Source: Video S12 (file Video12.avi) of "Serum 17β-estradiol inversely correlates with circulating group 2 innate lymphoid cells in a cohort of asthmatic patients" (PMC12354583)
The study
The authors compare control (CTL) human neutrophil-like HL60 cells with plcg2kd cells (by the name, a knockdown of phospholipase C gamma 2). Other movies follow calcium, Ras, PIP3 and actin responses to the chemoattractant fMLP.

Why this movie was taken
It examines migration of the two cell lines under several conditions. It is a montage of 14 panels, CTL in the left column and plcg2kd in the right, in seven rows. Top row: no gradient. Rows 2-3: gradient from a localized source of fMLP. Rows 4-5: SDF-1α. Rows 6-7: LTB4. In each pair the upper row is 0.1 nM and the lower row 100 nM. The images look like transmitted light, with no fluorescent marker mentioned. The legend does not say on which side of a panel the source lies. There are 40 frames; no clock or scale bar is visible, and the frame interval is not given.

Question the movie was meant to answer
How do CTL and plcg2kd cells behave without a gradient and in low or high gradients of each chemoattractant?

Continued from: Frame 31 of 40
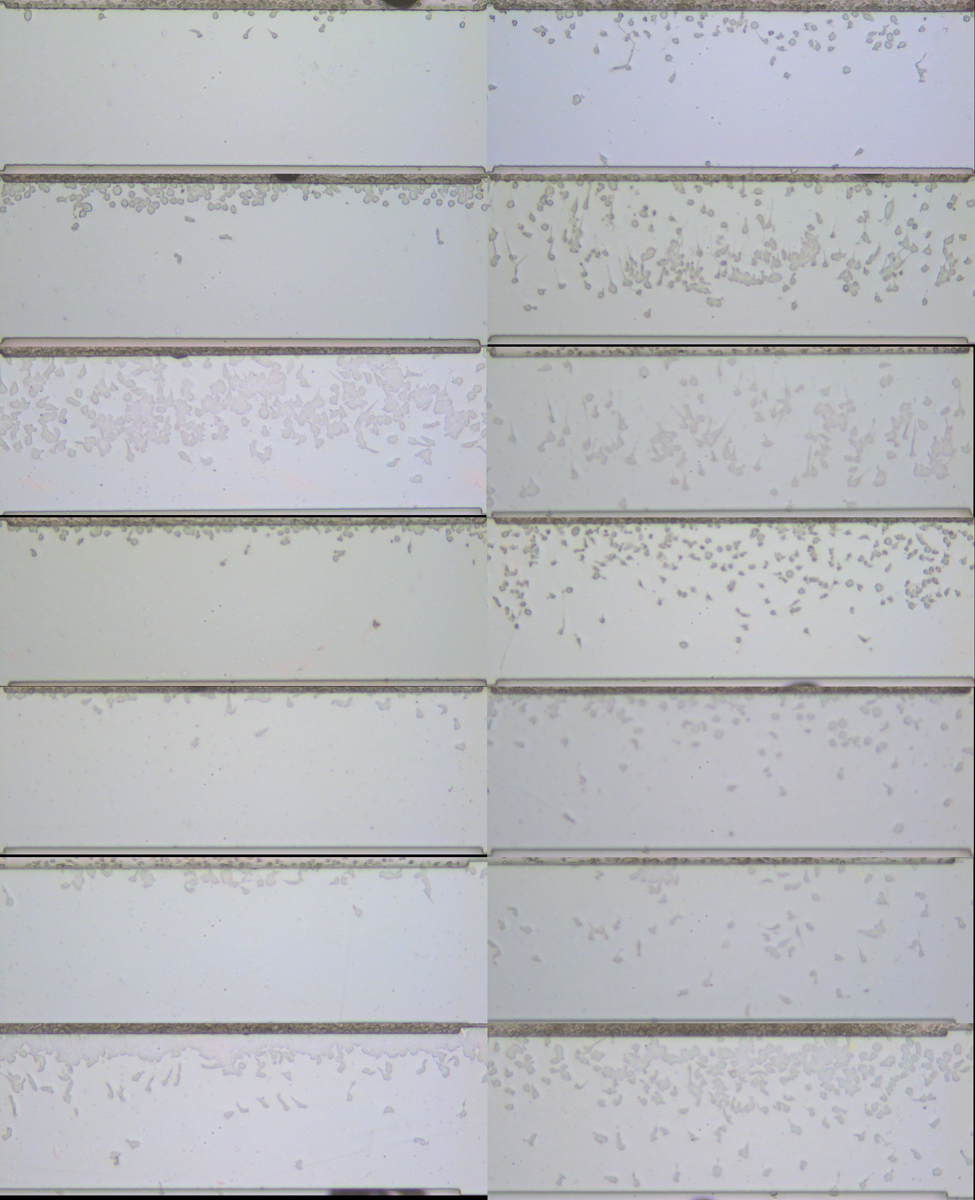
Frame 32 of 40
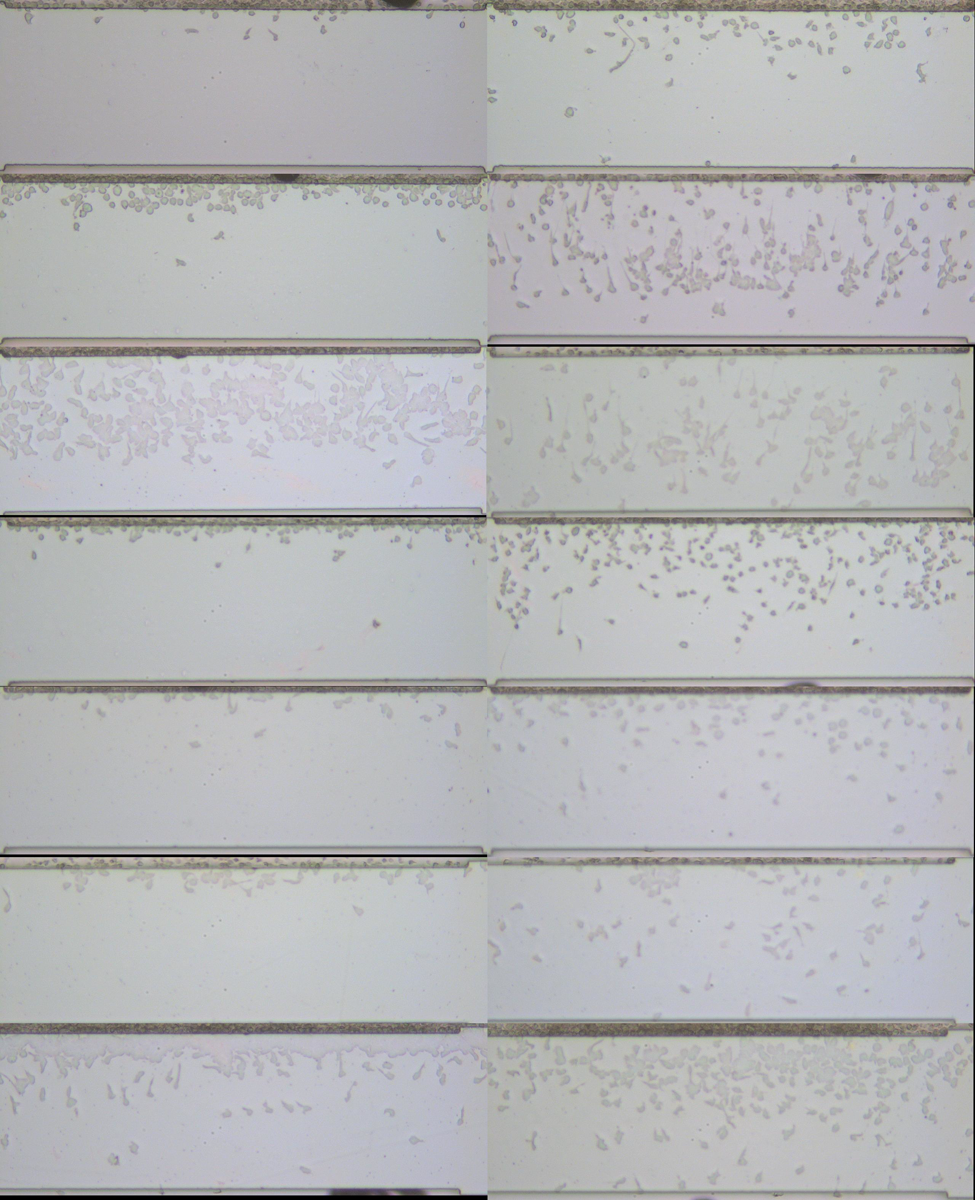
Loss of PLCγ2 leaves cells able to travel but does not fix their heading. In 100 nM SDF-1α, the farthest elongated plcg2kd cell shortens and shifts about a cell length back toward the band, while several cells behind it step outward by about half to one cell length. Its front probably lost actin drive and the body contracted toward an end that still held. The turn is one cell's change of polarity, since its neighbours keep advancing. The far round cell there stays fixed.

In 0.1 nM LTB4, the plcg2kd leaders still short of the far edge mostly stay in place. Saturated receptors are an unlikely cause if 0.1 nM is the source, because the LTB4 receptor BLT1 binds with an affinity near 1 nM in other work (PMC2600610). Too shallow a gradient or an ordinary pause fits better.

With no gradient, an L-shaped plcg2kd body strung along a thin strand straightens into one curve. A cell may have withdrawn a side protrusion, or more than one cell may lie along the strand. Another cell moves outward by about a cell length. CTL cells in weak fMLP and both SDF-1α doses barely advance.

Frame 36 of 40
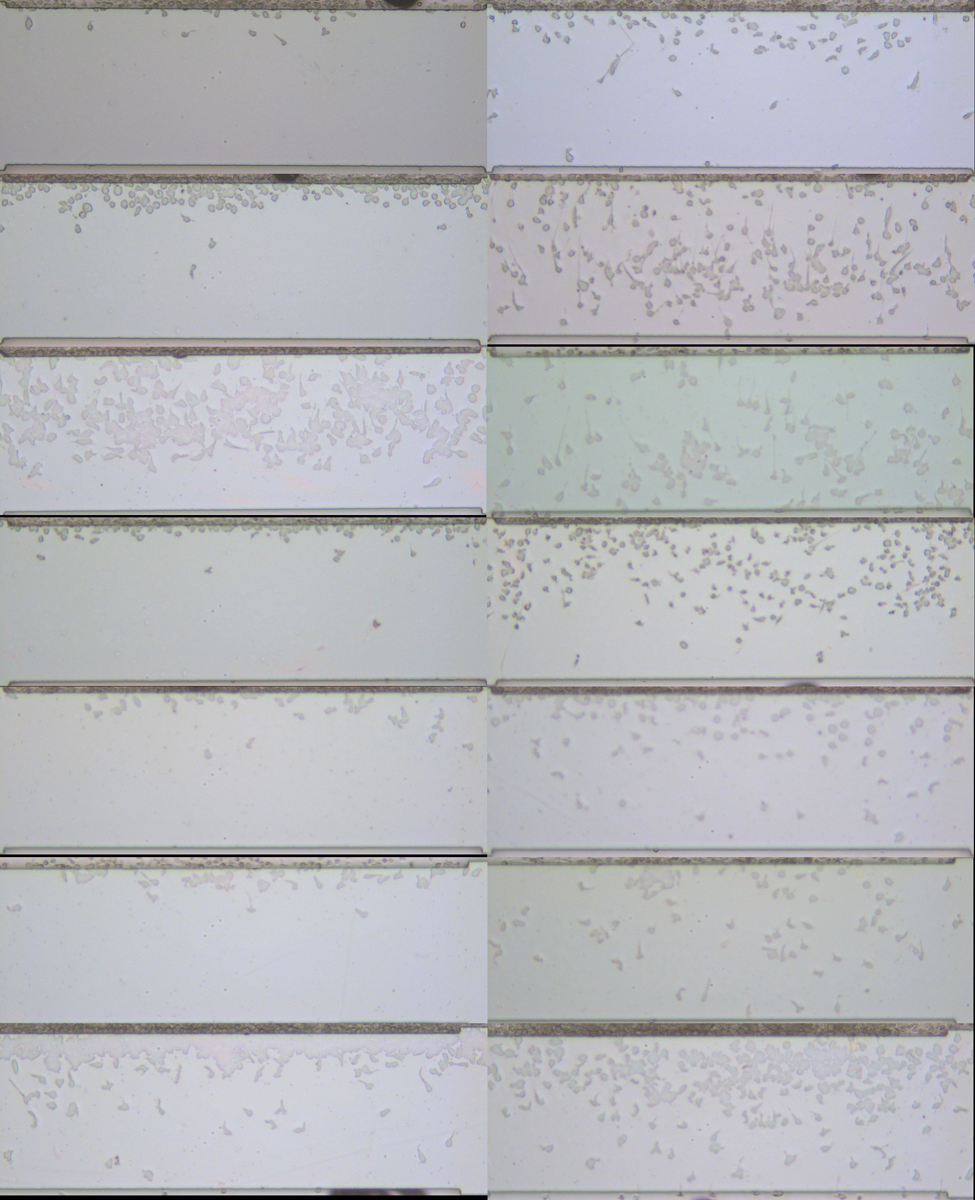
Several PLCγ2-deficient populations have now delivered their leaders to the far edge. In 100 nM fMLP, many plcg2kd cells reach it while clusters persist behind them, and in 0.1 nM fMLP the first single leaders arrive and pass over it, so even the weak cue lets them cross.

In 0.1 nM LTB4, the picture is split. Several plcg2kd leaders hold position a few cell lengths short of the edge, one stretching a tail, although another advances by about two cell lengths to near it. A shallow local gradient or cell-to-cell differences could explain the split; the movie cannot say which.

In 100 nM SDF-1α, distant plcg2kd cells move outward by about a cell length or more with sideways steps, and the round one I called fixed creeps nearly a cell. The former leader, however, crawls back toward the band by about four cell lengths, so its earlier turn became a true reversal.

CTL cells in 100 nM LTB4 also keep advancing by about a cell length as tailed singles, but in weak fMLP and LTB4 most stay near the band.

Without a gradient, one more plcg2kd cell travels steadily outward to the far edge, so reaching it alone does not demonstrate chemotaxis.

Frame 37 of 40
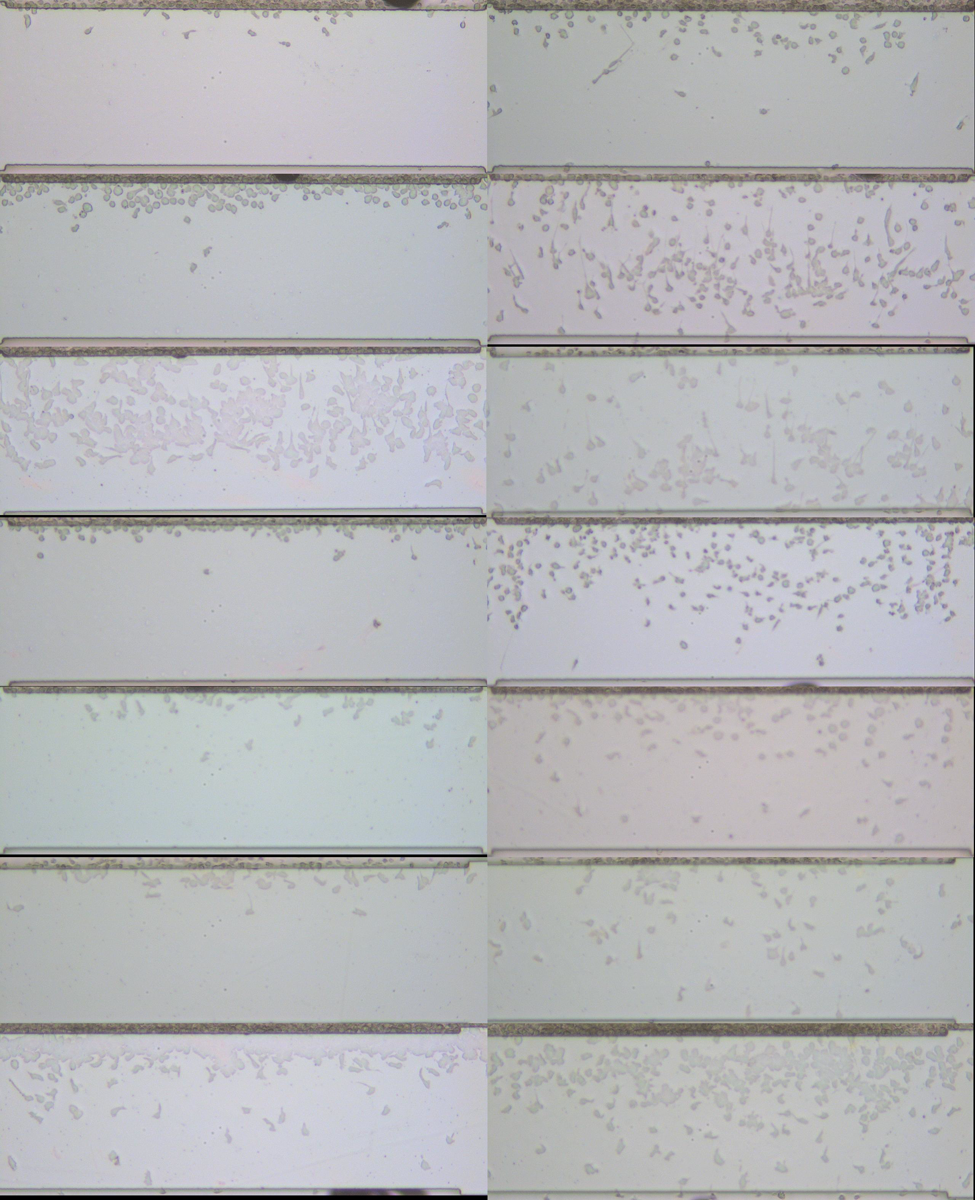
Strongly stimulated CTL cells are now reshaping and shuffling among neighbours more than advancing. In 100 nM fMLP, the broad front gains little: the most outward cell on one flank bends into an arch almost in place, and bodies behind it pack into clusters of flattened, overlapping cells. Their actin fronts probably stay active while spreading and contact with neighbours absorb the movement; a shallow local gradient or dulled receptors could also stall them.

In 0.1 nM fMLP, the two outlying CTL cells draw closer together, one moving outward by about half a cell while the other slips slightly back, so they share no steady heading.

Without a gradient, the plcg2kd cell that had reached the far edge is gone from the floor, leaving only a faint trace at the edge, so it probably crossed over. Another distant plcg2kd cell rounds up almost in place, which fits a pause between fronts.

In 0.1 nM LTB4, one plcg2kd leader edges up to the far edge, while another lets its front go and contracts back toward its tail. Travel and retreat thus occur side by side there. The farthest plcg2kd cell in 100 nM SDF-1α pauses.

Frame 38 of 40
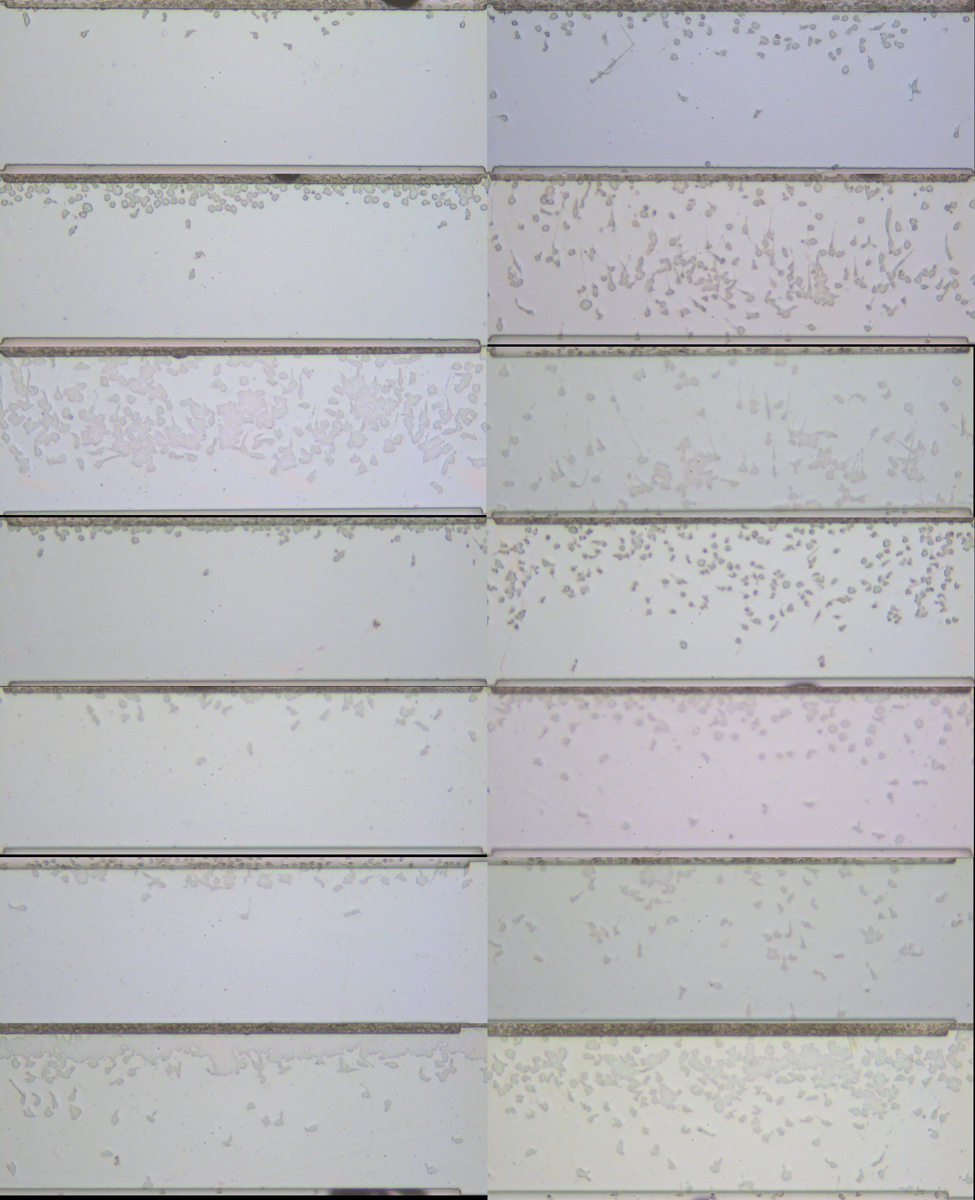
Control cells are repolarizing more than travelling. In 100 nM SDF-1α, one CTL cell near the band swings its long axis from sideways to outward almost in place, and two neighbours beside each other part. The two CTL leaders edge outward by less than half a cell length. In 0.1 nM LTB4, the outlying CTL cells slip mostly sideways, one still trailing a tail toward the band. Actin fronts probably keep relocating around these cells because the cue, or their reading of it, is too weak to hold one heading, though adhesion could also limit net gain.

In 0.1 nM fMLP, the two outlying CTL cells separate again, one gaining about half a cell, so their approach was temporary.

Among plcg2kd cells, steps are also short. Without a gradient, the distant cell that had rounded up elongates again, so rounding was a pause rather than a loss of motility. In 0.1 nM LTB4, two leaders now sit on the far edge, one trailing a tail back onto the floor, while the other two near them hold position.

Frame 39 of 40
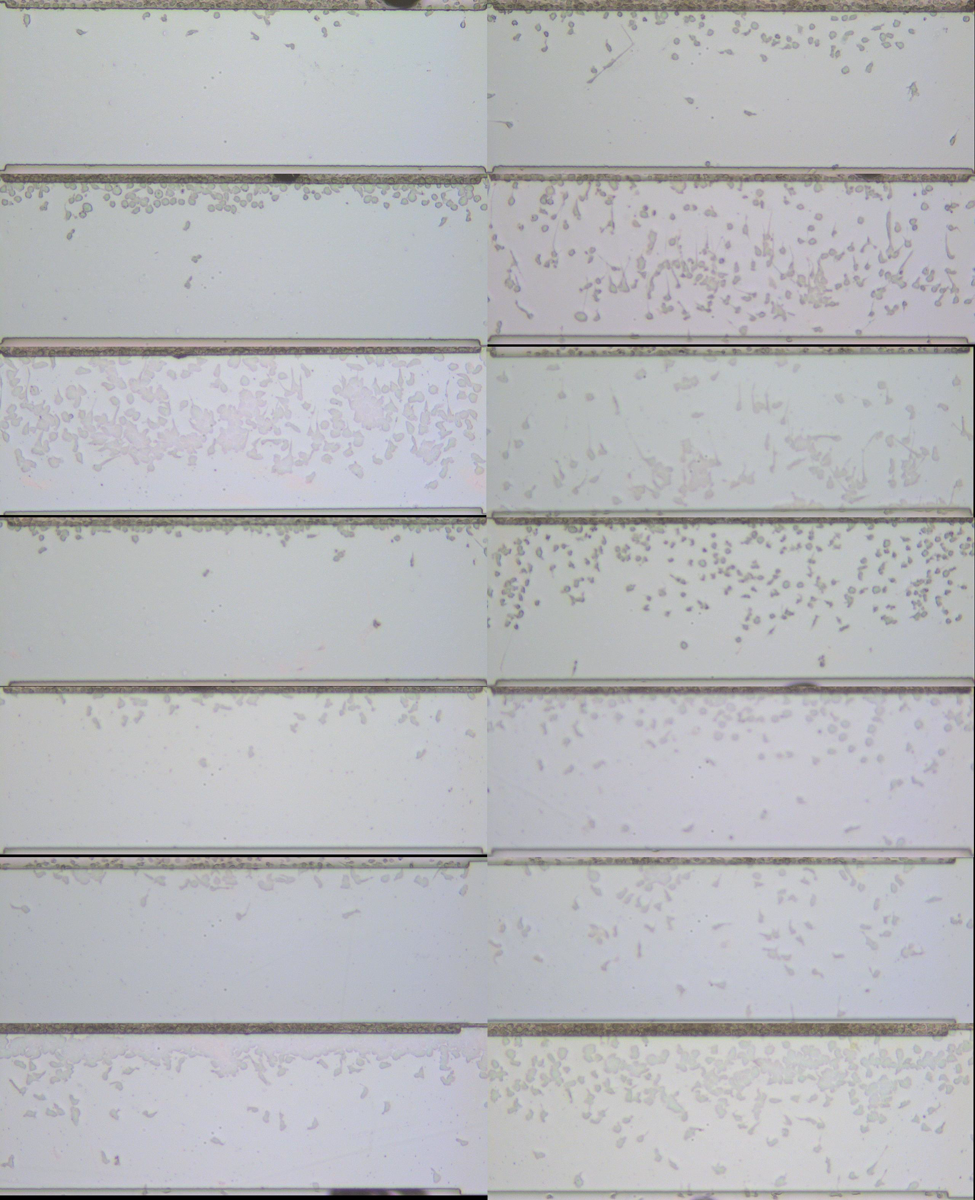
Cells are repositioning individually rather than advancing together. In 100 nM SDF-1α, several distant plcg2kd cells step outward by about half to one cell length, but an elongated one shortens and slips slightly back while the round one holds. Fronts are probably still switching on and off cell by cell, so outward bias does not guarantee steady progress.

In 0.1 nM LTB4, one plcg2kd leader passes over the far edge, leaving only its tail on the floor, so its body moved on faster than its rear let go. Two others hold position, and a cell leaves a cluster behind them. Among CTL cells in the same stimulus, another appears to push its body out from the edge on a tail toward the band, so slow escape continues.

In 100 nM fMLP, CTL cells pack further into flattened clusters with little frontal gain, fitting movement absorbed by spreading and contact. In 0.1 nM fMLP, the leading CTL outlier gains about half a cell.

Without a gradient, a few plcg2kd cells again step outward, so these short steps alone cannot demonstrate guidance.

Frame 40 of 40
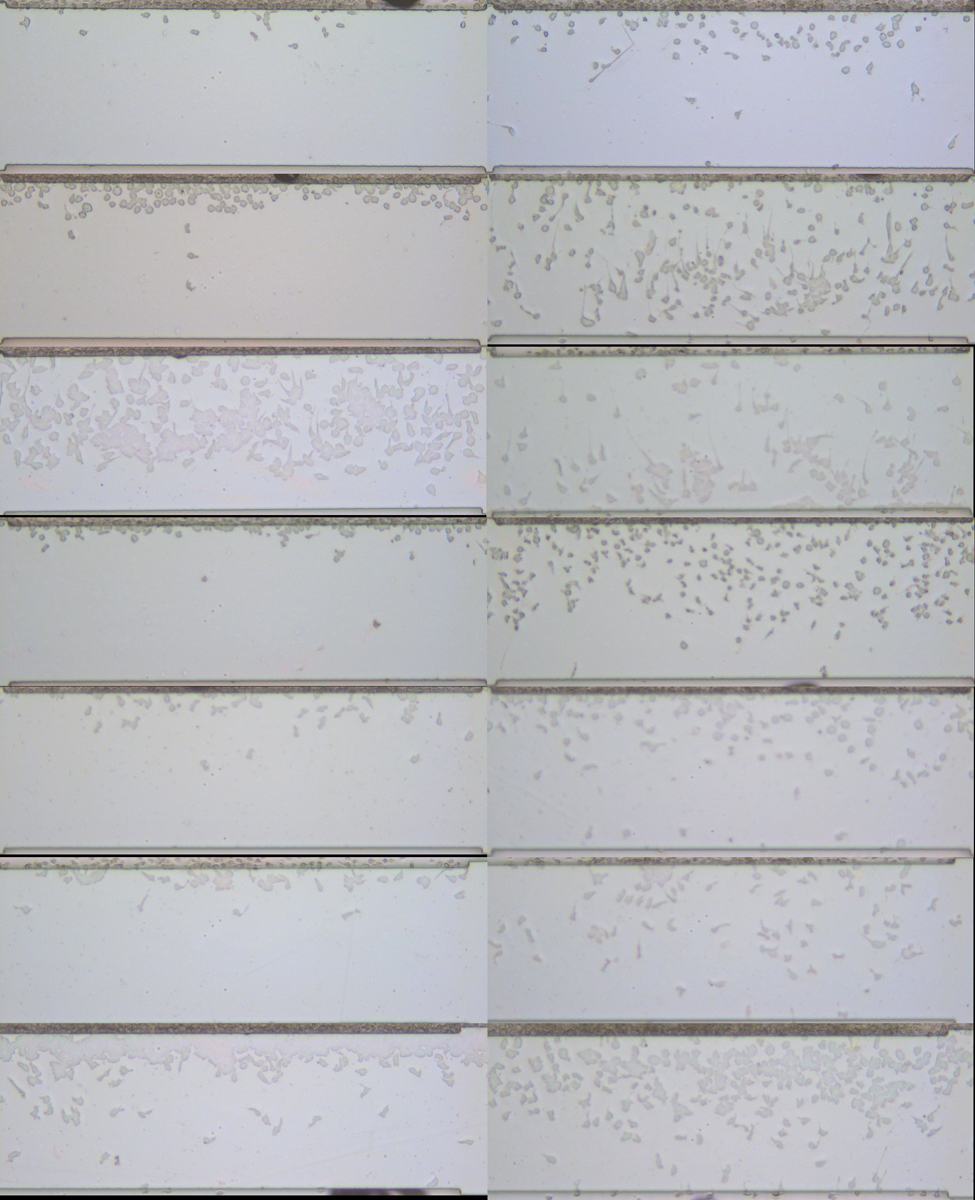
PLCγ2-deficient cells are still forming separate fronts as the movie ends, though few gain ground. In 0.1 nM LTB4, the plcg2kd cluster behind the leaders that stopped short of the far edge loosens into elongated cells lying side by side. This supports the escape I noted and suggests that each cell's traction overcomes its contacts. In 100 nM fMLP, plcg2kd clusters near the far edge barely move, and long tails remain. CTL cells there stay in flattened clusters, while the outlying CTL cells in 0.1 nM fMLP make only small shifts.

Without a gradient, one distant plcg2kd cell moves sideways by about a cell length, again showing unguided motility.

Overall, CTL cells travel well in 100 nM fMLP and LTB4 but little in weak stimuli or SDF-1α, whereas plcg2kd cells spread outward in every stimulus, most strongly in fMLP, and more sparsely with none. Reduced Ras braking could explain this heightened response, but basal motility, unequal starting numbers and some carried-in cells prevent outward distance alone from proving better gradient sensing.

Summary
HL60 cells crawl by pushing an actin front outward while myosin retracts the rear; chemoattractant receptors bias where fronts form. PLCγ2 makes IP3, which releases calcium, and diacylglycerol, so its loss could alter Ras control and sensitivity.

Cells began in a dense band with unequal fringes (frame 1). By frame 7, plcg2kd cells were leaving it in 0.1 nM LTB4 and spreading in 0.1 nM fMLP, while CTL cells barely moved. By frame 18, the plcg2kd fMLP sheet had left the band; it later broke into chains and single cells (frames 24–32), and its leaders crossed the far edge (frames 34–36). In 100 nM fMLP, CTL cells spread as a broad front, then packed into flattened clusters short of that edge (frames 37–40), while plcg2kd leaders began crossing it at frame 28. In 100 nM LTB4, both lines sent out single cells that crossed, CTL by frame 23 and plcg2kd by frame 31. CTL cells in SDF-1α mostly reshaped near the band. Without a gradient, a few CTL cells emerged late and stayed close, while at least five plcg2kd cells reached the far edge (frames 20–36).

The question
The movie answers partly. Without a gradient, CTL cells remain near the band, whereas some plcg2kd cells wander across the whole floor. In all three 0.1 nM stimuli, few CTL cells leave, scarcely more than without a gradient in LTB4 and SDF-1α, while plcg2kd cells populate the floor (frames 18, 32, 40); some in SDF-1α were probably carried in early. At 100 nM, both lines migrate in fMLP and LTB4; in SDF-1α, plcg2kd cells go farther than the few escaping CTL cells. By frame 40, the outer half of the floor holds about 58% (0.1 nM) and 72% (100 nM) of plcg2kd cell area in fMLP, 31% and 25% in LTB4, and 18% and 15% in SDF-1α, against 11% with no gradient. For CTL it holds about 33% in 100 nM fMLP, 17% in 100 nM LTB4 and almost none elsewhere. The advance in fMLP therefore clearly exceeds unguided scatter, LTB4 does so moderately, and SDF-1α hardly. Better gradient sensing is unproven: source side and starting numbers are uncontrolled here, unguided cells also travel outward, and molecular activity is not shown.

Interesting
First, plcg2kd cells in 0.1 nM fMLP flatten into a moving sheet (frame 18) resembling CTL cells in 100 nM, whereas CTL cells in 0.1 nM stay rounded. HL60 cells lacking the Ras inhibitor CAPRI are also flatter, with raised basal Ras and better chemotaxis in weak gradients (PMC9630474), so PLCγ2 loss may lower the threshold for spreading and adhesion by the same route. The resemblance is clear, the cause uncertain. Measure spread area, integrin activation and Ras across uniform doses, with PLCγ2 rescue.

Second, long tails persist in plcg2kd cells in fMLP and without a gradient (frames 24–40). Reduced calcium might slow rear release, but CTL cells also form tails, so confidence is low. Compare tail lifetimes while imaging calcium and myosin, and test calcium restoration.

Third, plcg2kd leaders in 0.1 nM LTB4 diverge: some cross the far edge (frames 30–39), while others hold position a few cell lengths short of it. Receptor saturation is unlikely if the source is 0.1 nM, because BLT1 binds LTB4 with an affinity near 1 nM (PMC2600610); a flattened gradient or cell-to-cell differences fit better. The split is fairly certain, its cause not. Image a tracer of similar size to map the gradient, then renew or steepen it.

